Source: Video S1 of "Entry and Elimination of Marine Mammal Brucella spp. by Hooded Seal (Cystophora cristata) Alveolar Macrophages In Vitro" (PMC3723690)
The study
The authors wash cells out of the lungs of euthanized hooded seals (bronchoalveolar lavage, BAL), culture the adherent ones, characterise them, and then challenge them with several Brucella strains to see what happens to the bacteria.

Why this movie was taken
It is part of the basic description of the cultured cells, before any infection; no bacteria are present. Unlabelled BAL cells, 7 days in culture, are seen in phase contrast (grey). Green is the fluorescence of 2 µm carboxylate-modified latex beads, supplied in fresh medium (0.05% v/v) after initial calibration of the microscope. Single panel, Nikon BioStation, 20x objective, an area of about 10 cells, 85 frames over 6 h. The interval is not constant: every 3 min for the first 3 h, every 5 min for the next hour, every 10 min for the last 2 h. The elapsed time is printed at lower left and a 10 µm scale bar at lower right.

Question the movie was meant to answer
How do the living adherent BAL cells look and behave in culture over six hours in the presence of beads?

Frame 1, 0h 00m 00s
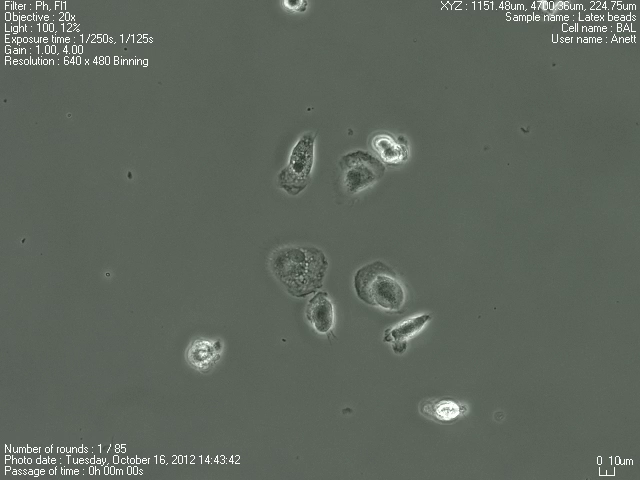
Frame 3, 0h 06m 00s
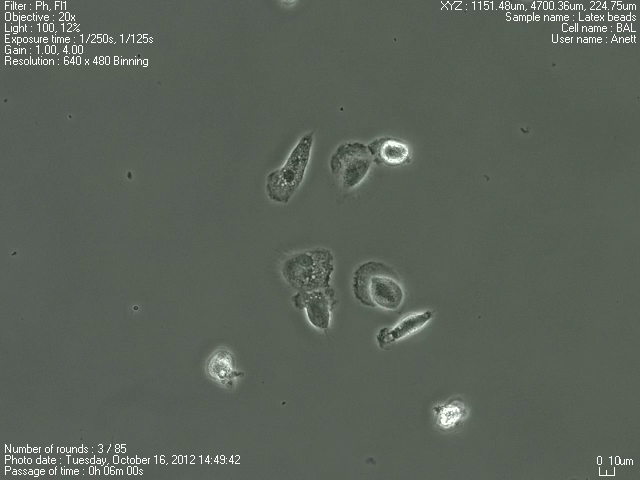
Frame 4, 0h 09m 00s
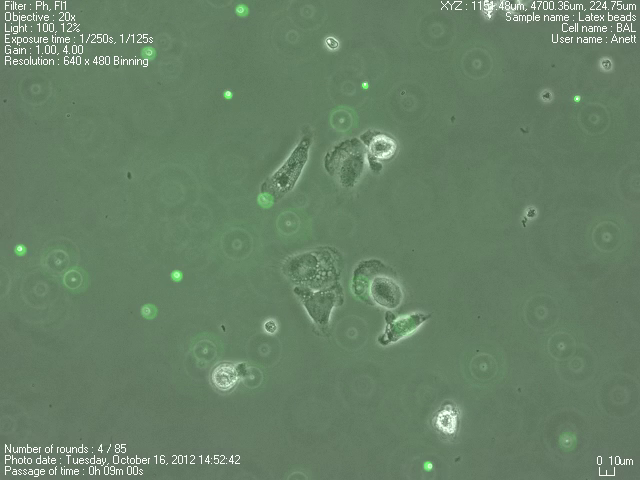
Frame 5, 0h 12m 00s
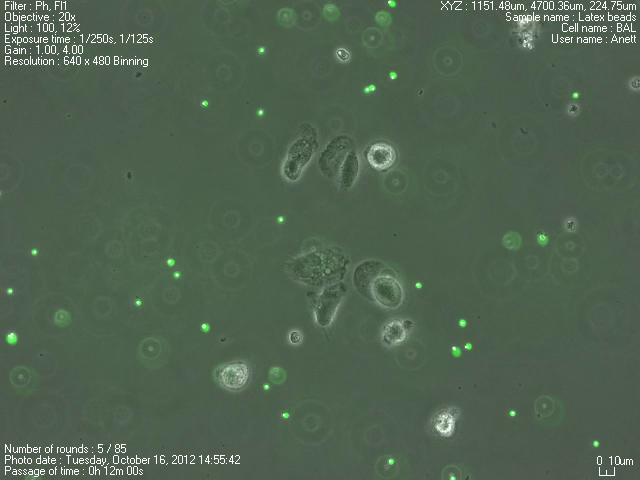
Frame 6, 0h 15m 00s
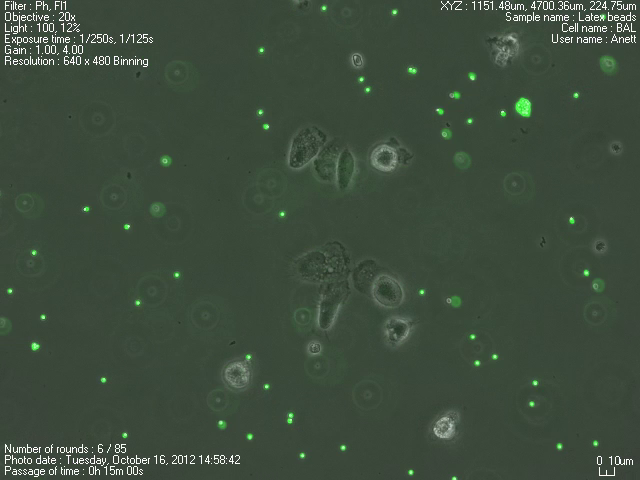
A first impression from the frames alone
Most cells remodel vigorously for six hours but end almost where they started, while two cells roam away. Seen: comparing frames 1 and 85, the skirted, spindle and small lower cells finish within roughly 5-10 µm of their starting points. The upper phase-bright and broad cells finish within roughly 10-15 µm, and the vacuolated cell within about 20 µm. In between they reverse polarity, stretch, contact neighbours and make local excursions of tens of µm. The largest cell and the vesicle-cluster cell instead travel far and leave their areas. Established: a persistent random walker at about 1 µm/min would usually spread by many tens of µm in six hours. Inference: the cells may be confined to home ranges, by self-deposited matrix or adhesive patches, by mutual attraction between neighbours, or by a sedentary state distinct from a roaming one. The notes describe individual moves but not this lack of net displacement.

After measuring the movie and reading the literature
Crawling seal lung cells mostly stay home
In one movie of cultured seal lung macrophages, six of the nine cells present at the start crawl or reshape for six hours yet finish within about 20 µm of where they began, while one neighbour and one visiting cell cross much of the field.

The cause of this behaviour is untested: no movie lacks beads, and none varies substrate or isolation. What can be checked is whether the cells stay, and whether staying exceeds chance.

They stay. Tracking all cells through 85 frames, with identities checked through each contact, shows that six of the nine cells present at frame 1 end within 20 µm of their start, after paths of 133-487 µm. Drift is negligible. The vacuolated, broad and phase-bright cells really leave, by 34-48 µm, and come back; the skirted and small lower cells mainly reshape on the spot. Two bottom cells that the reader left out end 36 and 56 µm away, so the contrast with the roamers is graded. The largest cell ran 252 µm almost straight; the vesicle-cluster cell is a visitor.

Is this more than a random walk? Probably, for some cells. Comparing free movement (with shape wobble allowed) against confined movement, 5 of 8 residents here and 2 of 4 in Video S3 individually favour confinement; pooled, each movie exceeds all 40 simulations, and the straight-running cell is correctly called free. Against it: five of twelve cells do not pass; one that does is mostly wobble; with wobble allowed, net displacement alone is unusual in only 3 of 8 and 2 of 4 cells; and a first, cruder confined model did not win. By the last 90 minutes seven of eight residents enter little new ground, but I have no simulated baseline for that.

Why they stay is open. Neighbours do not move together (correlation 0.03), which speaks against mutual holding. Beads are sparser inside the ranges, which may be result or cause. One broad cell circles its centre about three times, hinting at an internal turning habit. Two cells simply slow down. Turning back at the edge of one's own footprints, demonstrated in epithelial cells (PMC8257581), would fit, but the ageing test specific to it was not significant (p = 0.30), and patchy adhesion would look the same.

The source paper says only that cells are motile and many migrate more than twice their size; Figures 1 and 4 plot no motion. By net displacement two of ten tracked cells qualify. Subdiffusive individuals on flat surfaces are described in other cells (PMC6324209). What is left is modest: a confirmed observation, probable confinement in about half of twelve cells, a new cell type for a known behaviour, and no established mechanism.

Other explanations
1. Chance for a persistent walk. For: S, F, G, v3Q, v3U are individually compatible; few net-displacement p-values survive once wobble is allowed. Against: pooled bootstrap in both movies. About 25-30%.
2. Shape wobble mistaken for migration. Explains E and S and part of D; not A, B, C, which excurse 34-48 µm with bodies of about 30-34 µm equivalent diameter. As the whole answer 10%; certainly a contributor.
3. Intrinsic turning without spatial memory. B goes 3.25 turns in one sense round its centre; the confined-noise null's 99th percentile is 3.2, but B was picked from 12, so only suggestive. About 20-25%.
4. Mutual attraction between neighbours. Against: neighbour velocity correlation 0.03, distant pairs 0.04; L left the cluster freely. The D-E pair alone is 0.22. About 10%.
5. Bead carpet as a fence. For: at the end bead density is 6.3 outside against 1.7 per 1000 µm² inside the ranges and all movies have beads. Against: cells sweeping or shading their patch would give the same; L and T crossed beaded ground. Not excluded. About 15%.
6. Slowing after the medium change. For: E and F slow; 60-min MSD falls in 10 of 12 residents (p = 0.04) and, relative to 10-min MSD, the fall is not significant (p = 0.30). Against: A, B, C, D, S keep their 10-min speed. About 15%.
7. Patchy adhesion: untested.
These overlap and do not sum to one.

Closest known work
Nearest, opened: PMC8257581. MDCK, Caco2 and RPE1 cells were studied; MDCK and Caco2 reverse at the border of ground they have visited, with subdiffusive, ageing 2D tracks; preconditioned substrate raises effective diffusion 4-fold. Same: reversal within a domain, flattening MSD. Different: epithelial cells with footprints shown by experiment; here macrophages, no manipulation and no significant specific ageing.
PMC6324209 (opened): individual cells on 2D coverslips span exponents 0-2, a large minority subdiffusive and poorly fitted by persistent walks. Same: graded mix. Different: human cell lines.
PMC11687909 (opened): mouse bone-marrow macrophage speed and net/path ratio linked to shape; no home-range test in the passages read.
PMC12890529 (abstract only): sessile alveolar macrophages on live mouse alveoli; not crawling in culture.
PMC12247838 (abstract only): macrophages migrating persistently on entering 2D confinement; a different regime.
Left as new: only the case, low net displacement of motile seal alveolar macrophages.

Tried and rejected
A first automatic run swapped B for C at frame 40 and C for T at 31-36; redone with checked seeds. A confined model without persistence did not beat the persistent walk in any bootstrap except E and v3Q (p = 0.04 each), and clearly lost for A, B and F; it lacked persistence and was replaced by a persistent confined model against a free model with wobble. This model choice was made after seeing the first result. Ageing normalised by 10-min displacement: not significant. Neighbour coupling: none overall. B's circling: suggestive only. No simulated null was run for the newly entered area. Cell W of Video S3 is cut by the frame edge and left out; T was not bootstrapped; F overlaps printed text late, so its track is less reliable. Searches on macrophage home ranges and two-state motility found no direct match.

